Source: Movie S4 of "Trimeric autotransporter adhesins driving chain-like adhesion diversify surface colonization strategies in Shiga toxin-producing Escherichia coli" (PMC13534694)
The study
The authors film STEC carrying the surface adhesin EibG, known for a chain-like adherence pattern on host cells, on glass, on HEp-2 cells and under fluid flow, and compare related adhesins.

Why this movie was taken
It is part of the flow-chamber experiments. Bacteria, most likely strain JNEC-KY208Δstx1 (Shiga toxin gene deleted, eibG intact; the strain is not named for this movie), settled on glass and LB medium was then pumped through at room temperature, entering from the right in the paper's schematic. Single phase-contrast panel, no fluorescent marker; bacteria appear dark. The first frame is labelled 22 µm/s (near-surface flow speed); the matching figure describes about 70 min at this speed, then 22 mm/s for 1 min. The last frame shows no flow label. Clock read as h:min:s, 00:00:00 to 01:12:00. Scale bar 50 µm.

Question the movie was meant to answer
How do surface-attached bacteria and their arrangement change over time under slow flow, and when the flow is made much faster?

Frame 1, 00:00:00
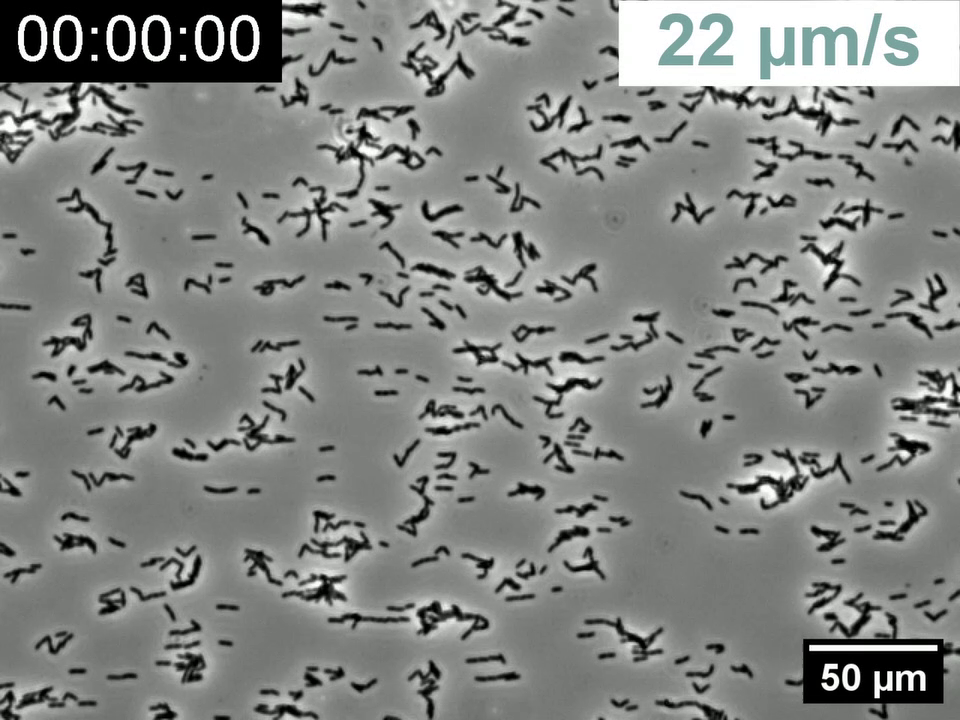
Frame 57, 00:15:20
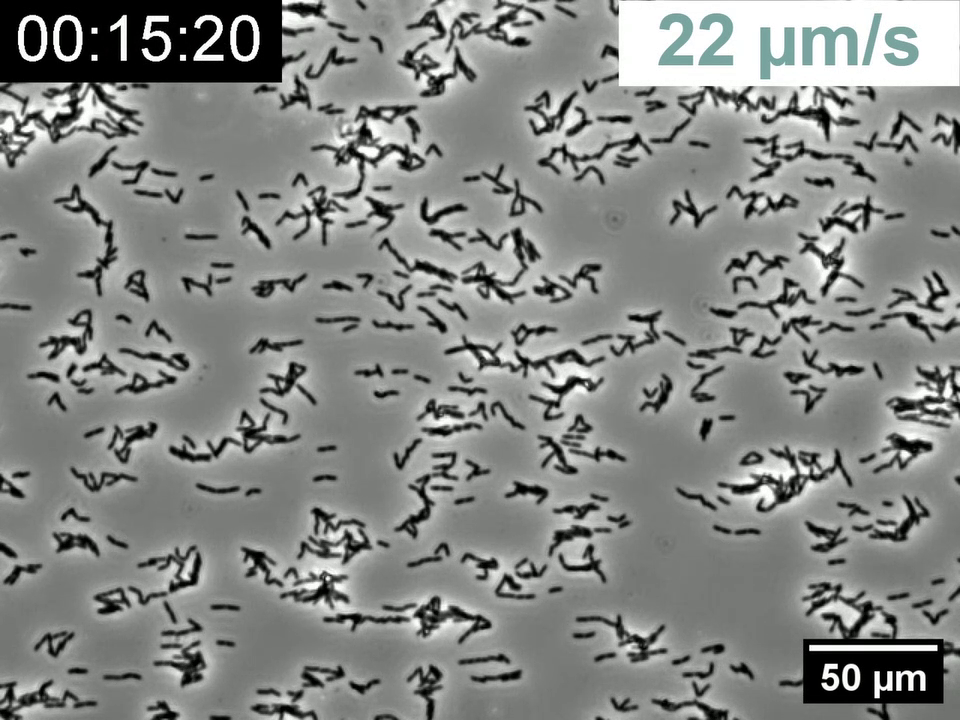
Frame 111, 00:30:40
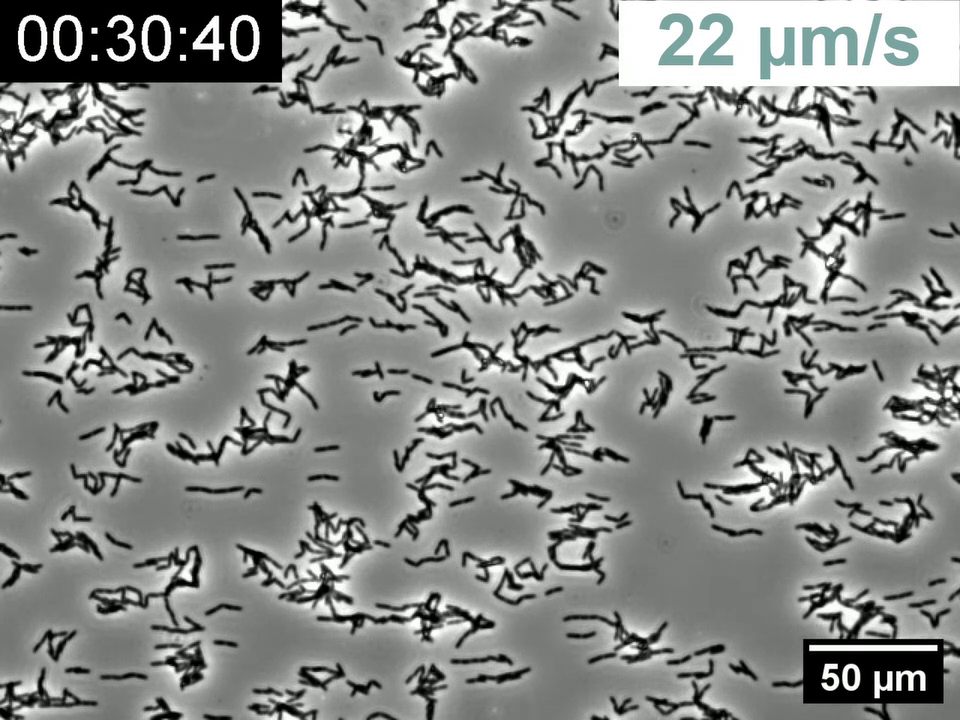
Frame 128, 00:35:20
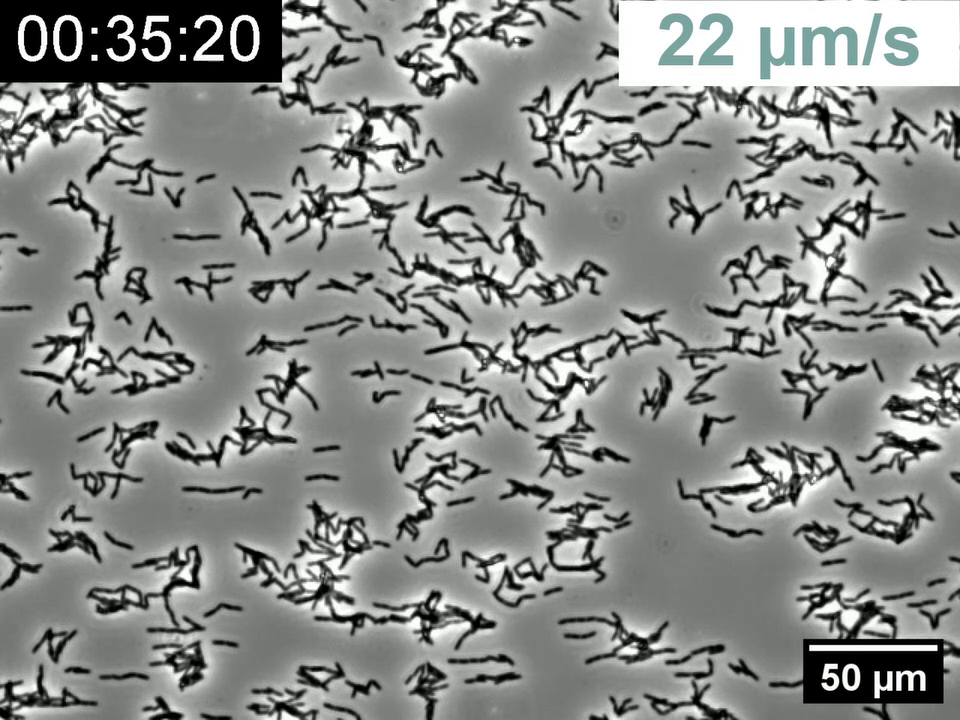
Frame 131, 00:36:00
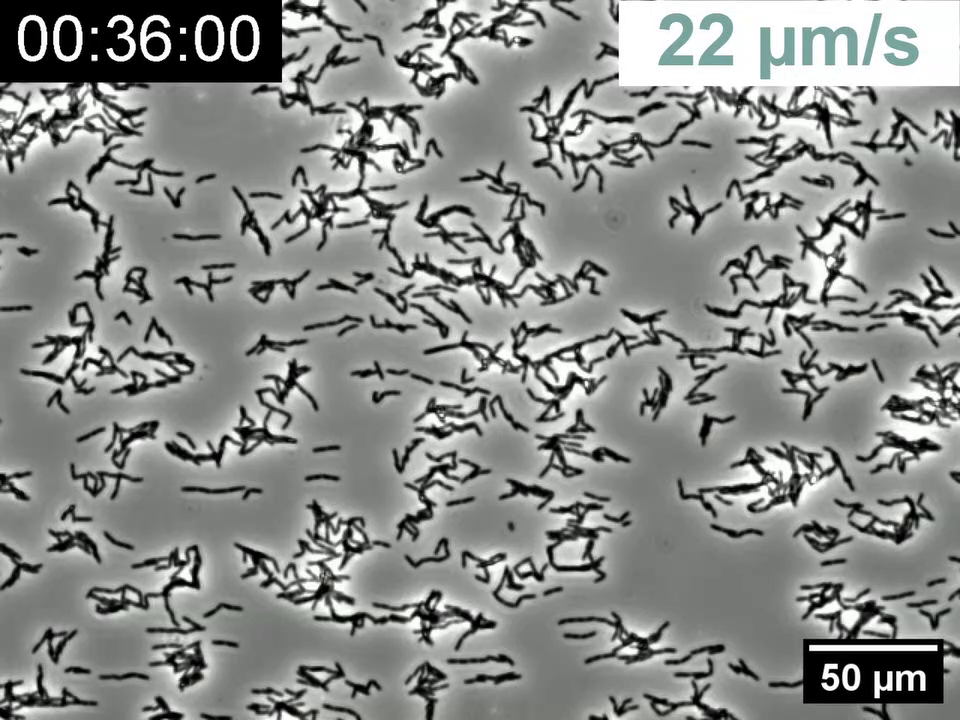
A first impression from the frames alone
After fast flow, surviving cells lie where founder cells first sat: attachment may be a lasting property of the founding contact that offspring on the same glass do not fully acquire. Seen: in the contact sheets several unconnected founder rods grow into or join chains over 70 min. After fast flow a short piece remains at almost the founder's original position, while the cells added downstream or bridging to neighbours are gone. In at least two cases the remnant is roughly one founder length, not the whole lineage. This extends Note 18, which described one chain that broke into two pieces over two founder sites. Inference: offspring lie on the same glass and presumably carry the same adhesins, so they might be expected to hold equally well. Possible causes are bonds that matured while cells settled without flow, holds restricted to old poles or old envelope, or LB components coating the bare glass before offspring reached it. The lower cost of the hold for one cell than for a long chain also needs to be separated from contact age.

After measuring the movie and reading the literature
Torn bacterial chains survive at their first foothold
In one movie, when fast flow tore chains of E. coli growing on glass, what stayed behind covered the one spot of each chain that had not moved during slow growth in 36 of 38 torn chains, and that spot almost always lay where the original cell had first sat.

Not tested, first: reversed flow, pole age, settling time, glass coating and a strain without eibG. The tearing result comes from one movie and has no repeat.

Chains of EibG-bearing E. coli grew for 70 minutes on glass under slow flow and were then pulled by fast flow. The first reader noticed that remnants sat where founders had been. They do. After 22 mm/s, founder pixels are occupied 63% of the time against about 20% for nearby shifted footprints. Small surviving pieces contain founder positions more often than matched pieces placed elsewhere: 36 of 53 and 47 of 55, against 43% and 59% expected. Several isolated chains shrink to about founder length on the spot, while others keep long offspring stretches.

The slow phase adds more. Kymographs show chains fanning out around one motionless point while the rest slides along the glass. That point lies inside the founder in 63 of 64 tracked chains here and 56 of 58 in another growth movie, and it shifts little during tracking. In these near-straight chains, touching the glass did not usually fix the offspring to it.

The point also forecasts the tearing. Of 38 chains that lost length, 36 still had it covered, against 54% when survivor patterns are shifted around the chain; offspring columns were kept 31%. In 16 torn chains anchored away from the upstream end, the point was covered in 15 and the upstream tip in 4. The shift null is lenient, since downstream tips are lost more often anyway, and at 6.5 mm/s the score is lower, 28 of 31.

So the pattern is seen; a glass bond made by the founder is inferred. That a founding contact is a lasting property offspring cannot acquire is not shown. Founders had already survived washing. Growth was about one doubling. Survival declines gradually with time of occupation. About 27 pieces hold no founder pixels. In the EibA clump movie, founder sites survive better, but only 35 of 75 final pieces contain one.

Known biology offers an ordinary cause. E. coli adheres more strongly at its old pole, maturing over about a cell cycle; dividing cells under flow are asymmetrically attached; EibG is enriched at cell contacts. The source text reports breakage and partial release but, as far as read, not which part stays; its Fig. 3 images could not be viewed. What is left as new is the prediction of the surviving fragment from the motionless point.

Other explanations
1. Old-pole adhesion, maturing over about one cell cycle (known in E. coli): about 35% as the cause. For: 23 of 58 chains in MOESM7 and 15 of 64 here have the stationary point at the upstream end (0.9-1.1 of length); EibG is enriched at contacts and poles. Against as sole cause: most others lie at 0.2-0.9, though founders of two or more cells could place a pole in mid-chain. Poles untested.
2. Selection: frame-1 cells had already survived the wash, offspring are unselected. Fully compatible; probably contributes (about 30% as the main reason); needs no special founder property.
3. Contact age or bond strengthening: about 20%. For: survival rises with continuous occupation within bands of distance. Against: cells slide, so pixel occupation is not material contact age, and in the 6-10 px band the oldest pixels survive less (30%, 66 px) than younger ones (45%).
4. Bonds made only while settling without flow, or LB coating the glass: about 10%; untested.
5. Chain geometry (upstream end or centre stays): about 5%, not fully excluded because the null is lenient. In torn chains: anchor 95%, centre 63%, upstream tip 61%, downstream tip 26%.
6. Drift, threshold or crowding: below 5% for the pattern as a whole; neighbours may inflate single scores.

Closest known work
Nearest: PMC5856753 (Duvernoy 2018; opened, passages): E. coli and P. aeruginosa adhere more strongly at the old pole, inferred from the shift of a growing cell's centre, the same logic as my stationary point; it matures within one cell cycle. Differs: agarose-glass confinement, no flow, no adhesin chains, no tearing test.
PMC11263347 (Hubert 2024; opened, passages): E. coli under flow; dividing cells asymmetrically attached, non-dividers held by both poles; cells tagged by birth time. Differs: single cells, no survivor-to-founder map after a flow step.
PMC13534694 (source; opened, passages): same movie, partial release; does not say which part stays.
PMC12511318 (Swiatek 2025; opened, passages): EibG and EibD found all round the cell but enriched at cell-cell contacts; chain formers adhere better to plastic; no flow test in the passages read.
PMC5491521 and PMC12780176 (search abstracts only): adhesion less reversible within minutes of contact; segmented filamentous bacteria attach by a tip and grow filaments.
What is left as new: in an EibG chain, the motionless point of slow growth lies in the founder and predicts which fragment survives tearing (36 of 38, one movie).

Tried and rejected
Drift: under 1 px, rejected.
Whole-field shifted footprints do not control for chain geometry; matched displaced pieces and tracked chains were added.
Continuous pixel occupation as contact age: graded but confounded by sliding; not used as proof.
Single-founder lineage list: chains realign, so not used.
Survival profile of a check: its row window missed tilted chains, e.g. near (448,327); replaced in a check. Its looser score (anchor covered in 64 of 64) is not used; a check gives 61 of 64 over all chains.
MOESM9: 51% of frame-1 pixels retained vs null 7%, but it cannot separate founder from offspring. MOESM6: 72% vs 35% under slow flow only. MOESM7: frame-1 sites 76% vs 47% late in growth, no fast phase. None counted as a repeat of the tearing result.
Upstream-end rule: not a full account (4 of 16 tips vs 15 of 16 anchors).

